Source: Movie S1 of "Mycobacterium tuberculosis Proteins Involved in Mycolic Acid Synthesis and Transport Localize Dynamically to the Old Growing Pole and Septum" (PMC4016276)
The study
Mycolic acids are the main lipids of the mycobacterial outer envelope. The authors fuse M. tuberculosis FAS-II enzymes (MabA, InhA, KasA, KasB) and the transporter MmpL3 to GFP, express them in the non-pathogenic model Mycobacterium smegmatis mc2 155, and ask where they are during growth and division.

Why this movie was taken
It is the control, with GFP alone, not fused to any protein, made from the acetamide-inducible PamiE promoter. Live bacteria grow at 37°C under an agar pad of 7H9 medium with a low dose of inducer (0.02% acetamide). Time 0 is after about 3 h of pre-incubation on the pad. Wide-field microscopy, 63x objective. Left panel: bright field (shown in red) merged with GFP (green). Right panel: GFP channel only, same field. One frame per hour, 16 frames, printed clock 00:00 to 15:00 H. Scale bar 5 µm.

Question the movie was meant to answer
Where in the cell is the signal of unfused GFP, and does its distribution or brightness change as the bacteria grow and divide?

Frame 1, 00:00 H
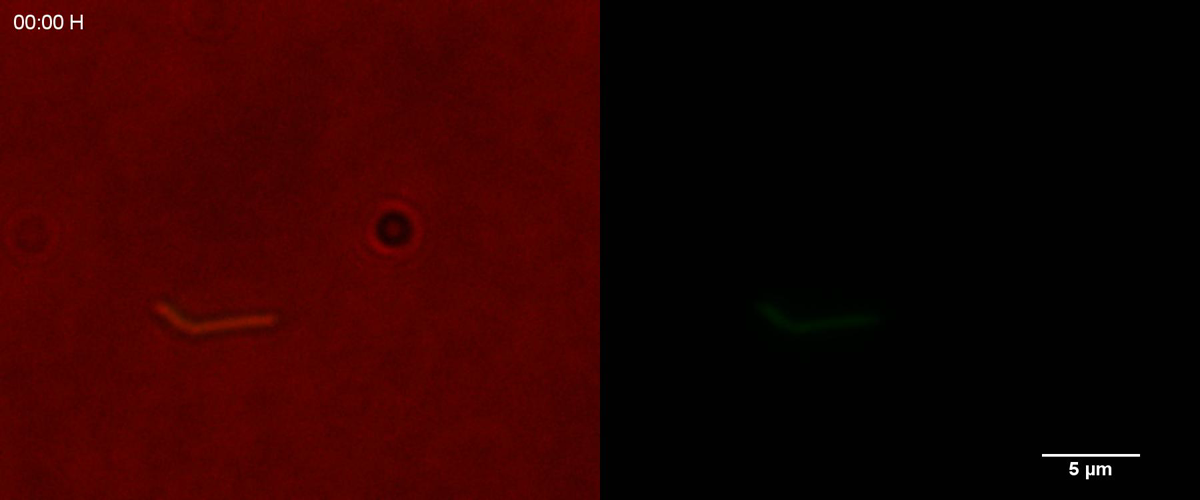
A single *Mycobacterium smegmatis* rod, about 6 µm long and bent a third of the way along, is making a low level of free GFP after 3 h on the inducer pad. Mycobacteria elongate by inserting new envelope (peptidoglycan, arabinogalactan and the mycolic-acid outer layer) near their poles rather than along the side wall. They then divide by a septum, and the daughters often snap into a V. In other work, envelope-building proteins concentrate at these poles and septa, which is why the authors ask where the FAS-II enzymes and MmpL3 sit.

Here GFP carries no targeting partner, so it should diffuse through the cytoplasm and report only cytoplasmic volume and the balance of synthesis from PamiE against dilution by growth. Any polar or septal enrichment of a fusion must exceed this baseline.

At this moment the GFP signal is faint and runs along the whole rod, through the bend, with no bright focus at either pole and no dark gap that would reveal a septum. Weak expression probably reflects the low acetamide dose and early induction. The bend could be a curved single cell or two unequal daughters still joined; this frame cannot decide, though the unbroken signal slightly favours one shared cytoplasm.

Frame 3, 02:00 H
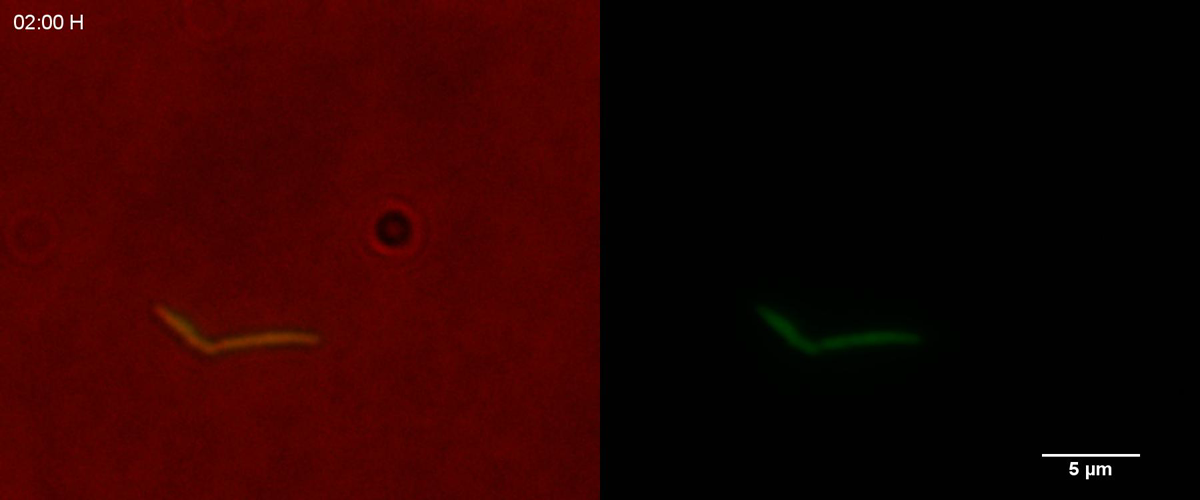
The bacterium is elongating while it makes GFP faster than growth dilutes it. Total length along the bend rises from about 6.4 to 8.8 µm, with both arms lengthening over both hours, yet the GFP signal more than doubles all along the rod. Accumulation from PamiE, plus maturation of GFP already made, probably explains the rise. Without a fixed mark on the wall, the movie cannot show whether the new envelope was added at the poles.

GFP still fills both arms at similar brightness, with no polar focus; the slightly fainter tips fit their thinner cytoplasm. By 02:00 H a narrow dim gap has appeared beside the bend, which has become a little sharper. The signal there is about a quarter lower than on either side, whereas at 00:00 and 01:00 H it ran through without a dip. A septum excluding cytoplasmic GFP, with unequal daughters still joined, would explain both, although a local constriction or slight defocus could look similar. The cytoplasm was therefore probably shared at first and partitioned around this hour, though a very thin septum could have closed earlier without showing.

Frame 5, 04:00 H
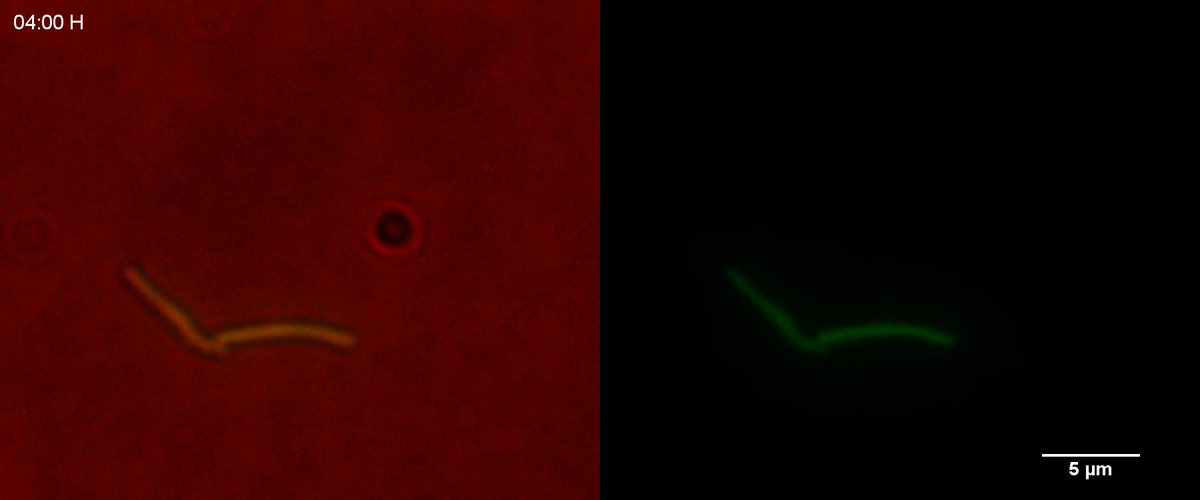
The two arms are now clearly separate daughter cells. By 04:00 H their inner ends no longer line up: the shorter cell's end slips beneath its sister's, and each end bounds its own GFP-filled cytoplasm. This makes a septum the best reading of the earlier gap, rather than a constriction or defocus.

Both daughters keep elongating, from about 9 to 13.5 µm combined. The shorter gains more, roughly 2.8 µm against 2.3 µm, and from a smaller start: it lengthens about 1.75-fold and its sister about 1.5-fold. Their outer tips advance while the junction stays nearly fixed, as outer-pole growth would produce, but the offset inner ends suggest those poles may also be extending and pushing past each other.

GFP still fills both cells without a polar or junctional focus. The shorter cell has dimmed by about a fifth, especially toward its outer tip, while its sister brightens slightly by 03:00 H and then holds. Faster dilution by growth could explain the overall difference, since a focus shift shared by both cells would dim both; a thinner or slightly tilted tip probably explains the gradient, since free GFP should mix within each cell.

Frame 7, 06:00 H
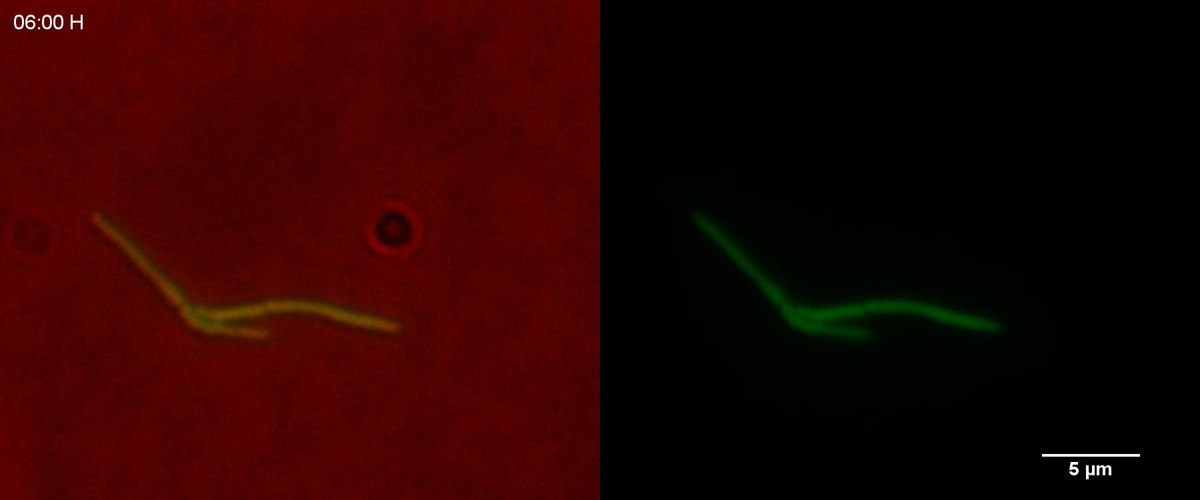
Both daughters now clearly extend their inner ends, the new poles made at the septum. The formerly shorter cell, now slightly the longer, sends a limb beneath its sister, lengthening from about 1 to 4 µm past the bend over both hours, while its outer arm gains about 2 µm. If the bend marks a fixed place on the wall, both poles grow and the new one contributes somewhat more; the bend could instead have migrated as the sisters pushed. The sister's outer tip advances about 2 µm and its inner end slides back along the limb, so outer-pole growth alone no longer fits. Combined length rises from about 13.5 to 22 µm.

GFP brightens in both cells by 05:00 H despite this growth, so synthesis again outpaces dilution, with sharper focus possibly adding to the step; it then nearly levels off. The first cell only regains its 02:00 H level and stays about 30% dimmer than its sister, in the limb as well as the outer arm. It is also still lengthening faster, about 1.75-fold against 1.5-fold, so faster dilution remains a good explanation, although unequal synthesis is possible. The bright junction is probably summed light from adjacent cells. Slight notches near the bend and a third of the way along the sister may be new septa, but remain uncertain.

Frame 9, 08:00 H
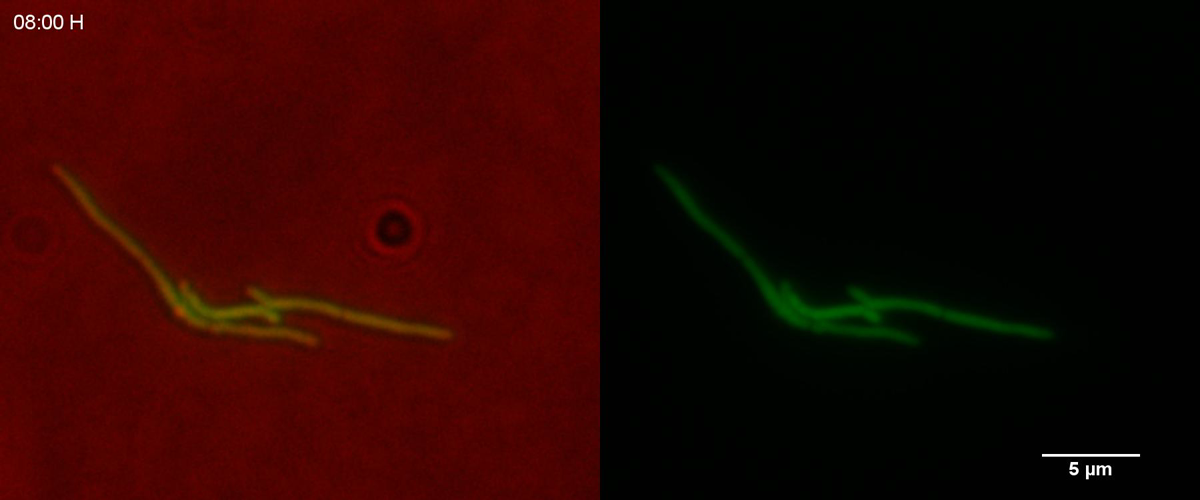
The sister cell has divided unequally into a short cell beside the bend, about 6 µm long by 08:00 H, and a longer outer cell of about 10 µm. The notch a third of the way along it was therefore a septum: its two new ends are offset by 07:00 H and cross by 08:00 H. The earlier notch at the bend was more likely the sister's inner end, which now curls up beside the first cell.

New poles are growing again, since the crossing ends extend past each other, but the outer cell gains more at its old pole (about 2.7 µm against 1 µm). The first cell now lengthens about equally on both sides of the bend, and at over 16 µm may hide a septum there.

Combined length rises roughly 1.5-fold, to 33 µm. GFP roughly keeps pace, brightest in the short cell and dimmer in the first cell's outer arm, but stays diffuse. The extra brightness where cells cross or press together is probably summed light, not polar or septal recruitment.

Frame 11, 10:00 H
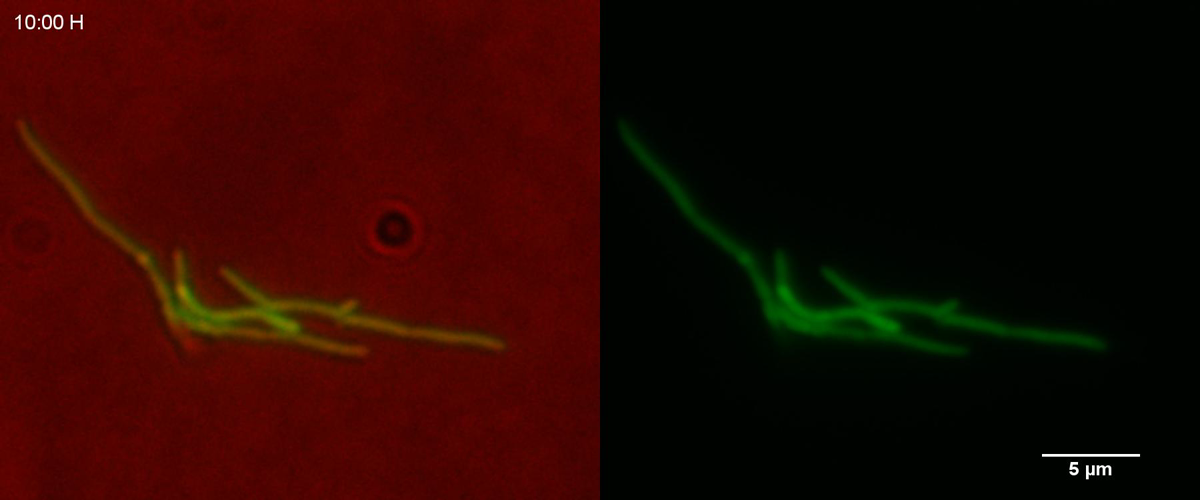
The outer cell has divided again, into an inner cell of about 6.5 µm and an outer one of about 9 µm. A narrow GFP gap, already faintly present at 08:00 H, becomes a step by 09:00 H and crossing ends by 10:00 H. As before, a septum separates the cytoplasms before the new poles grow past each other.

The first cell has probably divided at its bend too. Its outer arm now meets the limb at a sharp angle, and a blurred projection there may be a new pole pushing out of focus. A fresh kink midway along the outer arm could be another septum. Both outermost tips advance nearly 3 µm. The limb's end, made at the first division, now keeps almost the same pace at about 2.5 µm, while younger exposed ends gain about 1.5 µm, so growth continues at both pole types and appears to quicken as an end ages. Combined length reaches about 47 µm, roughly 1.4-fold.

GFP still shows no discrete polar or septal focus. The short cell stays bright even beyond its crossing, so summed light alone does not explain its signal; higher GFP content is possible. Its dimmer curled tip may be defocused or newly septated.

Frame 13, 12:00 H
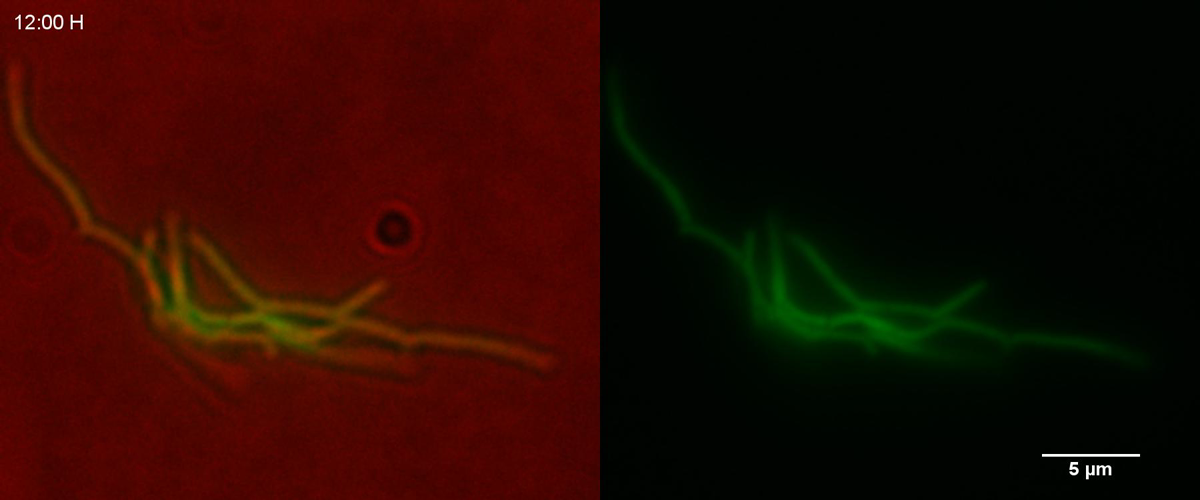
The first cell's lineage keeps dividing, and its daughters now push out of the focal plane. The kink midway along its outer arm was very probably a septum: an inner end emerges beside it by 11:00 H and extends past its sister by 12:00 H. The blurred projection at the bend lengthens to about 4–5 µm, strengthening the reading that the bend divided and a new pole is growing there.

The crossed sisters farther along also extend their new poles, the exposed end by about 1.7 µm, while both outermost tips again advance nearly 3 µm. A small end protruding from the limb suggests it has divided too. Sharper kinks in both outermost cells are candidate septa.

GFP holds through 11:00 H, then appears weaker at 12:00 H; simultaneous blurring of cell outlines makes defocus the likelier cause than lost expression. Sharp steps bordering the short cell's bright stretch at 11:00 H fit overlap or a septum, since free GFP should mix. No discrete polar or septal focus appears.

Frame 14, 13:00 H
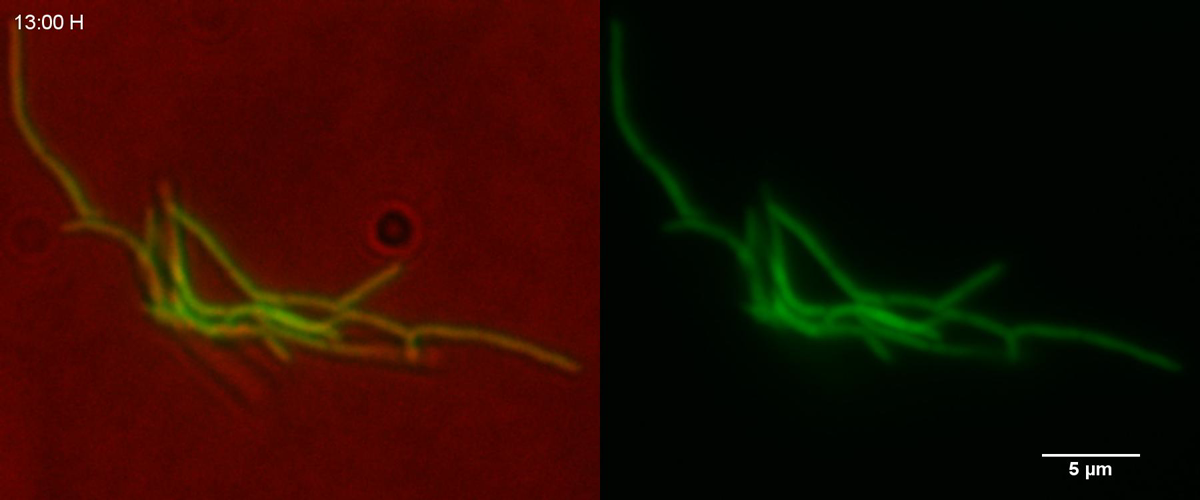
Both outermost cells have now divided: the kinks flagged at 12:00 H were septa. Each now bears a spur of about 1 µm, where a newborn end has slipped past its sister. On the side of the first cell's outer arm, the spur continues the inner sister; at the opposite end of the colony, its owner is less clear. A sharp kink before the ends pass each other fits the V-snapping known in mycobacteria, in which the outer wall probably breaks unevenly around the septum.

Growth continues at ends of different ages. The outermost tips advance about 2 and 1.5 µm, the exposed crossed end about 1 µm, and the end protruding from the limb slightly less, supporting a division there.

GFP regains its brightness as cell outlines sharpen, so the drop at 12:00 H was mainly defocus. GFP fills the new ends without polar caps; the brightest stretch remains where cells overlap, with a blunt cell end now resolved at its edge.

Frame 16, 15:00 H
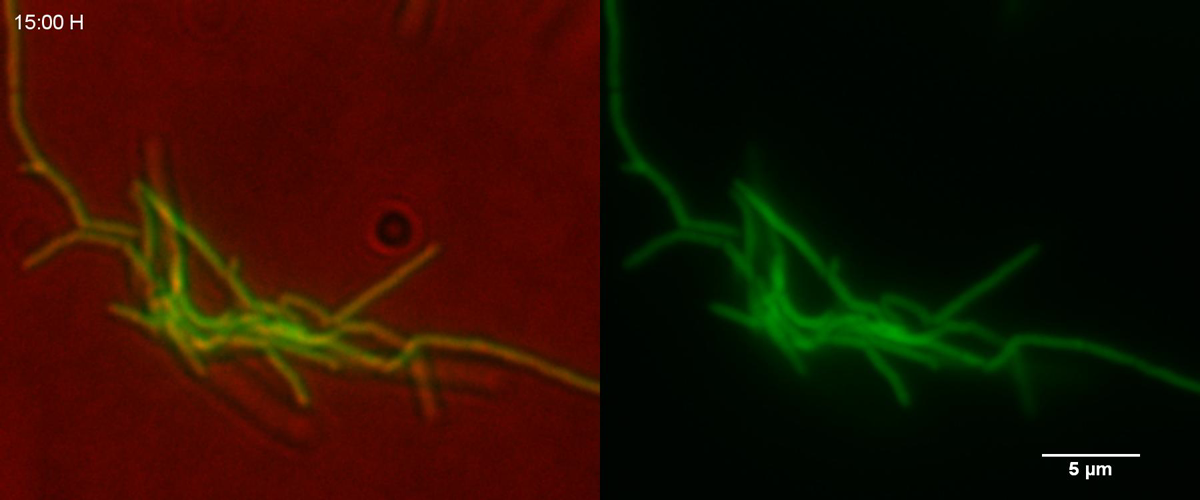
The lineage keeps dividing, and one division now plays out in the open. In the long cell rising diagonally from the tangle, a narrow GFP gap by 14:00 H is followed by a short spur at that site by 15:00 H, as expected if a septum splits the cytoplasm before a new pole slips past its sister. Near the tangle, the same strand separates into offset ends. A fresh spur on one outermost cell marks another likely division. Clear gaps farther out on that cell at 15:00 H and midway along the opposite outermost cell at 14:00 H may be septa.

At the earlier division beside the first of these cells, both newborn ends extend in opposite directions, one spur lengthening from about 1 to 3.5 µm. At the colony's other end the outermost cell now continues into one newborn end, while the spur, lengthening out of focus to about 3 µm, probably belongs to its sister. Both new poles can therefore grow at either site. Exposed ends elsewhere gain about 2 µm. The outermost tips leave the field, so total growth cannot be measured.

GFP fills new ends without caps, and septal sites show gaps, not foci. Exposed cells hold similar brightness, suggesting synthesis roughly balances dilution; the bright tangle is mainly overlap. Free GFP is therefore a cytoplasmic baseline against which polar or septal enrichment of a fusion can be judged.

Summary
*M. smegmatis* grows as a rod that elongates, partitions its cytoplasm with a septum, then separates into daughters that slip past each other. Here one bent rod founds a tangled microcolony while making free GFP from PamiE. Combined cell length rises from about 6.4 µm at 00:00 H to 47 µm at 10:00 H, a doubling time near 3.5 h; later overlap and cells leaving the field prevent measurement.

A GFP gap, absent at 01:00 H, appears at 02:00 H and becomes two offset cell ends by 04:00 H. By 06:00 H both daughters extend their new ends, and outer tips keep advancing too. Further divisions follow at 07:00–08:00, 09:00–10:00, 11:00–13:00 and 14:00–15:00 H, several preceded by a gap or kink. The expected polar insertion of envelope fits these movements, but no wall marker proves it. Daughters pile up and leave the focal plane as new poles slide past sisters. GFP accumulates early, then roughly keeps pace with growth.

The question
Free GFP lies throughout the cytoplasm, without a lasting focus at poles or septa. The movie answers this clearly for exposed cells: 04:00 and 08:00 H show filled rods, 13:00 and 15:00 H show new ends without caps, and 02:00 and 14:00 H show gaps at probable septa. In the study's GFP-MabA movie (S2), bright foci stand out at cell ends, so comparable imaging can reveal a focus when there is one. Distribution changes only as cytoplasm is partitioned. Brightness is answered partly: it rises two- to fourfold by about 05:00 H, except that the first cell dims at 03:00–04:00 H while its sister does not. Afterwards exposed cells change little: the first cell's outer lineage climbs by about a third by 15:00 H and its sister's outer lineage falls slightly, within what focus could contribute. The drop at 12:00 H is mainly defocus. Bright patches in the tangle mostly reflect overlap, so localization and expression there cannot be resolved.

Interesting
1. New poles grow soon after separation: the first cell's limb gains about 3 µm between 04:00 and 06:00 H, and one spur lengthens from about 1 to 3.5 µm between 13:00 and 15:00 H. Other work finds that new *M. smegmatis* poles usually wait nearly 3 h before switching from slow to fast growth [PMC6978421], so activation may be early here, or the septa may be older than they look. The extension is clear, but sliding could contribute. Pulse-chase labelling with fluorescent D-amino acids would test this.

2. Cytoplasmic gaps precede visible separation by about 1–2 h (02:00–04:00, 08:00–10:00, 14:00–15:00 H). Septum closure may therefore come well before wall splitting. My confidence is limited, because frames are hourly and other work shows that sisters already split can stay closely apposed and look like one cell by light microscopy [PMC6978421]. A membrane dye, a septal marker and photobleaching of GFP in one half would time septum closure, and atomic force microscopy the split.

3. Sister cells can differ in GFP level. At 05:00–06:00 H the first cell is about 30% dimmer than its sister in exposed stretches on both sides of its bend, and it had been lengthening faster (about 1.75-fold against 1.5-fold every 2 h). Faster dilution fits, but unequal synthesis or focus could contribute. Daughters can also differ in length (about 6 and 10 µm at 08:00 H), and the short one looks brighter, though overlap makes that tentative. Confocal lineage tracking of separated cells, with a constitutive second fluorophore, would distinguish expression from optics.

